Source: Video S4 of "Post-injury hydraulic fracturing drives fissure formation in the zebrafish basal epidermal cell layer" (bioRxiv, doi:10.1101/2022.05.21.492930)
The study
The authors tear the tailfin of anaesthetised 3-day-old zebrafish larvae with a glass needle, image the two-layered epidermis (superficial and basal layers) live, and test the roles of the osmotic difference between fresh water and body fluid and of myosin II contractility.

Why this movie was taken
To follow external fluid after wounding. The larva, TgBAC(ΔNp63:Gal4); Tg(UAS:mCherry), has cytoplasmic mCherry in basal cells. It was wounded in hypotonic E3 medium with 2 mg/ml fluorescent 10 kDa dextran, left 7 min, washed for about 3 min, then imaged live by spinning-disk confocal. Top: mCherry (grey). Middle: dextran (grey). Bottom: merge, mCherry green, dextran magenta. The caption says TMR-dextran and surface projection; the methods say Alexa Fluor 488 dextran for live work. One frame per minute; printed clock 11 to 25 min, apparently after wounding. Scale bar 20 µm. The wound side is not labelled. The middle panel is entirely black in the first frame; the paper does not say why.

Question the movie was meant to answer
Does dextran from the external medium get into the wounded epidermis, and if so, where is it relative to the basal cells, and when?

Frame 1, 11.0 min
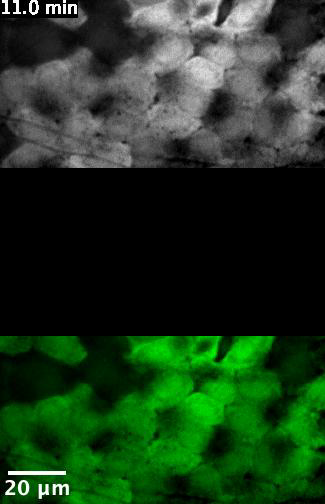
The larval tailfin epidermis is a two-layered barrier. Superficial cells, sealed by tight junctions, face the fresh water, and basal cells lie beneath them on the basement membrane. The seal normally keeps dilute external medium (about 12 mOsmol/l) away from the much saltier interstitial fluid (about 270 mOsmol/l or more; PMC7721437). A tear opens that barrier, so hypotonic medium can enter and dilute the fluid around the cells; in zebrafish, this osmotic drop is known to trigger cell swelling and to promote basal cell migration. The 10 kDa dextran should not cross intact membranes, so after the wash any that remains should mark external fluid held between cells or layers, or taken up by endocytosis.

At 11 min, the basal cells form a largely continuous sheet of rounded to polygonal cells, roughly 10–15 µm across, that retain cytoplasmic mCherry, so most appear intact. The larger mCherry-poor areas, spaced about a cell or two apart, are probably part of the resting tissue rather than fluid-filled gaps, because similar soft-edged patches dot the unwounded sheet in the study's overview movie; a large dim area at one edge may be a weakly expressing cell. A sharp cleft between two bright cells and small dark spots in the sheet are better candidates for intercellular spaces, though some spots could be vesicles excluding mCherry. The dextran channel is entirely black, without even background, so it may not have been recorded; this frame cannot show whether fluid has entered.

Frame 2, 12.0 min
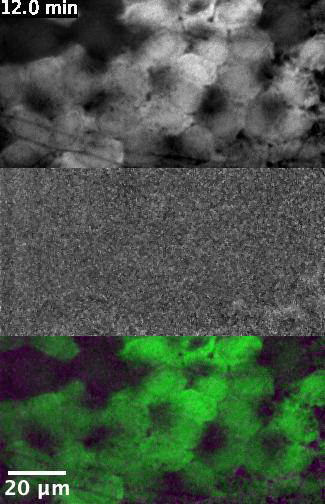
Fluid-filled spaces are probably opening between or beneath basal cells on one side of the field. Within a minute, small, sharp mCherry-free pockets have become more numerous around those cells, while neighbouring cells keep their mCherry, which argues against widespread lysis. Hypotonic medium entering through the tear could separate cells this way, but cell retraction or a slight change in the imaged surface could also expose gaps. The narrow cleft between the two bright cells has largely closed, perhaps as they swelled or moved together, though the sheet also shifted slightly.

The dextran channel now has a noise floor, supporting the view that the blank 11 min panel carried no usable data. Only a faint, diffuse patch rises above it, near the new pockets at the corner of that side. This may be the first trace of external fluid in the tissue, but the pockets themselves are not clearly filled. The larger mCherry-poor areas show no dextran enrichment, so their tint in the merge is background, not evidence of fluid.

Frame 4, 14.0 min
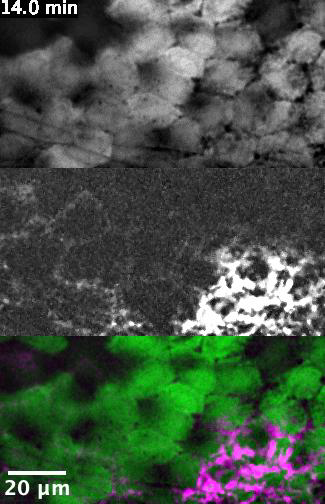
External medium now lies inside the wounded epidermis, in a branching network of spaces on one side of the basal sheet. The dextran mesh, first obvious at 13 min, sits where the faint patch was at 12 min. Basal cells under it keep as much mCherry as cells elsewhere, favouring extracellular fluid over mass lysis. Some strands run along dark clefts between cells, but most of the mesh lies across mCherry-filled cell bodies, so much of this fluid is probably spread between the superficial and basal layers rather than only between neighbouring basal cells. Because the bath was washed, it was probably trapped near the wound and is now redistributing; hypotonic entry or tissue contraction could drive that.

Faint, straight-sided outlines of larger polygons also appear beyond the mesh at 13 min. With sides of about 20 µm they are larger than basal cells, so they are perhaps superficial-cell borders holding a little dextran. Their simultaneous appearance means that a change in imaged depth or detection may explain part of the sudden onset. From 13 to 14 min the mesh fills in and roughly doubles its area while the sheet shifts only about 2 µm, so spread is more secure. Nearby basal cells become more sharply separated, but several dark gaps beyond the mesh lack clear dextran, so gaps alone do not mark labelled fluid.

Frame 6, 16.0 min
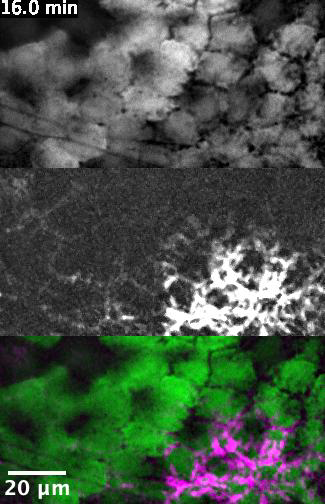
External fluid is working its way around more basal cells, and the sheet is loosening as it does so. At the mesh's edge, a rounded cell that had little dextran beside it at 14 min is partly outlined at 15 min and more sharply bordered at 16 min, while keeping its mCherry. That supports extracellular spread rather than filling of lysed cells. Much of the mesh's other displacement matches the tissue's drift of a few micrometres, so the real advance is local, about one cell wide, with only faint dextran arcs farther ahead.

Basal cells just beyond the mesh separate along distinct clefts, leaving one polygonal cell clearly outlined. These clefts carry little dextran, so they may hold unlabelled interstitial fluid or diluted medium, or open by cell retraction. Inside the mesh, mCherry is broken into small patches, probably where fluid pockets indent or overlie cells. The faint distant polygons persist without filling in, so spread from the mesh need not explain them.

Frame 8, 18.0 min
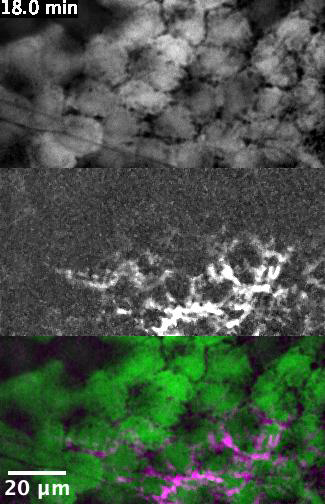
External fluid is now moving along the basal sheet over several cell widths while the original pool thins. From 16 to 17 min, dextran strands appear around cells beside the mesh, and by 18 min they form a clear arm reaching about 25 µm past its former edge, with a fainter tip at roughly 35 µm. The sheet drifts only about 2 µm. One strand of the arm follows a cleft opening between basal cells that were nearly continuous at 16 min and still hold mCherry, so fluid is probably prying cells apart, or filling gaps left as they retract. A parallel strand crosses cell bodies along the edge of one of the faint polygons present since 13 min. The far end of the arm is therefore not all new ground; fluid is probably entering a pre-existing seam, perhaps beneath a superficial-cell border.

Meanwhile, the broad, saturated mesh shrinks to narrow strands, and mCherry patches within it merge into fuller cell profiles. Together these suggest that a limited trapped pool is being displaced, perhaps by swelling or contracting cells; dilution, leakage, bleaching or a focal change could also thin the mesh, but bleaching cannot create the new strands. Spread is uneven: sharp clefts on another side of the mesh remain almost dextran-free. The other faint polygon edges have faded.

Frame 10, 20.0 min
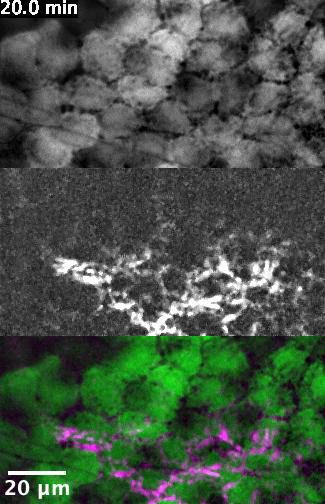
External fluid is now filling the paths it has already reached more than it is reaching new cells. The arm's faint tip hardly advances beyond the tissue's roughly 2 µm drift, but its far strands brighten strongly by 19 min and stay bright at 20 min, while the rest of the network gains far less, so local filling explains this better than a general focal change. New links join the arm to a lengthening lower strand, enclosing a basal cell that keeps its mCherry. One part of the arm fills the cleft along a row of basal cells; the other lies over the cell bodies of that row. A connected extracellular network, partly between cells and probably partly beneath the superficial layer, fits this best.

On the opposite side, the dextran ring around one cell breaks up by 20 min, so fluid is probably being redistributed as cells swell, contract or shift, with leakage or dilution also possible. The filled arm contains short fingers of dextran, and small dark holes pit the lower strand; these may be fluid running between cell protrusions or remaining attachments. Basal cells beside and ahead of the arm become rounder and more sharply bordered, yet many of their clefts lack dextran, so loosening still extends beyond labelled fluid.

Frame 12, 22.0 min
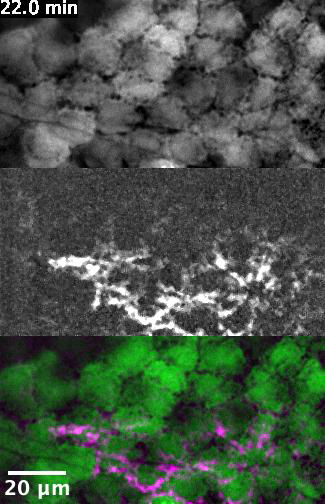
External fluid is settling into narrower, better-defined strands, with little net advance. The arm's tip moves only about 2 µm, matching the tissue drift, while its short fingers merge into one compact strand that now lies mostly over a row of mCherry-filled cells rather than in the clefts flanking them. A side branch that was weak at 20 min fills by 21 min and persists, running along the edge of a large basal cell and strengthening the link between the arm and the lower strand. The same seam held faint dextran at 14 min and dimmed by 18 min, so fluid is probably returning to a path that was already open as cells change shape and open or squeeze particular spaces.

Deeper in the network, some strands trace the outlines of rounded cells that keep their mCherry, again favouring extracellular fluid over lysis, but many still cross cell bodies, so these channels are not all between basal cells. On the side opposite the arm, the dextran breaks into smaller, thinner patches by 22 min, so the labelled pool there is probably being displaced, diluted or drained, though a focal shift could contribute. Some clefts between basal cells darken and widen without matching dextran, so cell separation and labelled fluid still do not coincide everywhere.

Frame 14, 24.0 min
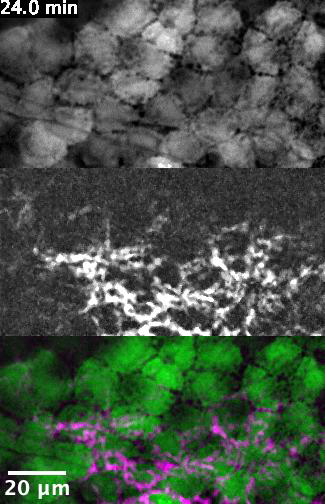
External fluid is again visible around and over many more basal cells, in a connected network. The gain comes to all parts at once: the dextran-rich area grows by more than half by 23 min and further by 24 min, in the arm, the centre and the side opposite the arm. At 23 min dextran rings a rounded cell in the middle of the network and a dimmer cell at its margin, both still holding mCherry, which favours extracellular fluid over lysis. The central ring is partly broken by 24 min, while the strand along the marginal cell's outer edge sharpens, so individual channels still change within a minute, probably as cells shift and reshape. The arm also thickens over the cell bodies it covers, probably as more fluid collects between the layers.

The side opposite the arm refills and extends by 24 min, so its thinning at 22 min need not have been lasting drainage. Because the bath was washed, this dextran probably comes from the trapped pool. However, faint straight strands far from the network appear at the same time, so a small change in imaged depth or detection may explain some of the gain, even though basal-cell sharpness shows no matching jump. The arm's tip barely advances beyond drift, and clear clefts farther out remain mostly dextran-free, although basal cells there are now separating too.

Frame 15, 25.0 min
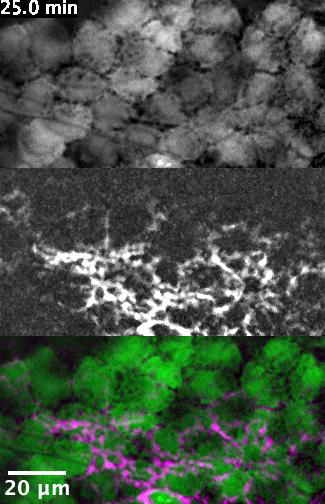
External fluid is being reorganised into better-connected channels around and over basal cells, with little outward advance. On the side opposite the arm, fragments seen at 24 min join into a curved strand bordering a rounded cell profile, and fluid more clearly outlines a bright, mCherry-retaining cell deep in the network. Cell reshaping probably lets neighbouring pockets connect, although a small focal change could also complete the outlines. A few dextran loops are only about 4–6 µm across, smaller than whole basal cells, so some probably surround protrusions, attachments or cell tips rather than cell bodies. The arm's bright tip stays nearly still, and faint strands beyond it sharpen without a clear connection.

Basal cells are also becoming pitted. Small round mCherry-free holes within their outlines have roughly doubled since 12 min, and where dextran is present it is slightly stronger in the holes than around them. They may be fluid pockets indenting the cell surface or vesicles that took up fluid; in the study's endosome movie, large PI3P-coated vesicles exclude mCherry in the same way.

Across the movie, dextran is clearly within the wounded epidermis from 13 min and still there at 25 min, while basal cells keep their mCherry. It lies partly between basal cells and partly across their bodies, probably under the superficial layer. That supports extracellular entry over mass lysis, but does not establish what drives it.

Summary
The larval epidermis keeps fresh water away from saltier interstitial fluid. A tear opens this barrier, and dextran trapped after washing reports where external medium goes. At 11 min the basal cells form a nearly continuous mCherry-filled sheet, and the blank dextran panel is uninformative. A faint trace at 12 min becomes a bright mesh by 13–14 min, although a change in imaged depth or detection may exaggerate its sudden onset. Basal cells then separate in a wave that starts on the mesh side at 14–15 min and reaches the opposite side at 22–23 min, about 65 µm away (roughly 7 µm/min). Dextran broadly follows this wave. At 16–18 min it spreads along an opening cleft and a faint seam already present at 13 min, while the original pool thins. From 19 to 22 min existing paths fill and reconnect with little outward advance. At 23–25 min the whole network enlarges, including the side that had thinned. Basal cells keep their mCherry relative to neighbours, but become more separated and increasingly pitted by small holes. The system behaves like a sheet that loosens progressively while trapped fluid is redistributed between and over its cells. This movie does not separate the drivers. In the study's companion movies, clefts hardly form in isotonic medium and are much reduced by a myosin II inhibitor, so an osmotic difference and contractility probably both contribute.

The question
Yes: external dextran is inside the wounded epidermis. It lies in branching spaces, partly in clefts between mCherry-retaining basal cells and largely across their bodies, which fits fluid between the basal and superficial layers as well as between basal cells. It is faint at 12 min, obvious from 13–14 min, extends several cells farther by 18 min and persists as a network at 25 min. The merges at 14, 18 and 25 min show this best: at 18 min the new arm partly follows a cleft, whereas at 25 min much of it overlies cells. The answer is clear for presence, and partial for timing and depth. Dextran was applied before recording and the 11 min panel is unusable, so first entry was missed. A surface projection cannot fully separate fluid between basal cells from fluid above or below them. Panel brightness also appears rescaled in each frame, so only comparisons with background or neighbouring cells are safe.

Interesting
1. The separation wave slows to several µm/min, similar to the far part of the wave in the study's overview movie, where it moves away from the wound. The wound here is therefore probably on the mesh side. By contrast, the whole field moves about 19 µm, and dark lines crossing the cells move with it, so this is more likely specimen drift than migration. Confidence: high for the wave and movement, moderate for the wound side and drift. Test: track cells against deeper, immobile landmarks with the wound in view.

2. Dextran refills the edges of large, straight-sided polygons first seen faintly at 13 min, and much of it later overlies basal cells. Superficial-cell borders may guide fluid beneath that layer. Some lateral clefts meanwhile stay without clear dextran, perhaps holding unlabelled or diluted fluid. Confidence: moderate for the shared path, low for the layer. Test: label superficial membranes and image dextran in depth, with dextran kept in the bath.

3. Small mCherry-free holes in basal cells roughly double between 12 and 25 min and are slightly richer in dextran than their surroundings. They could be surface pockets or vesicles taking up the fluid. The study's endosome movie shows large PI3P vesicles after wounding, but the holes here are unidentified. Confidence: moderate for the increase, low for identity. Test: combine dextran with the FYVE endosome reporter and a membrane marker.

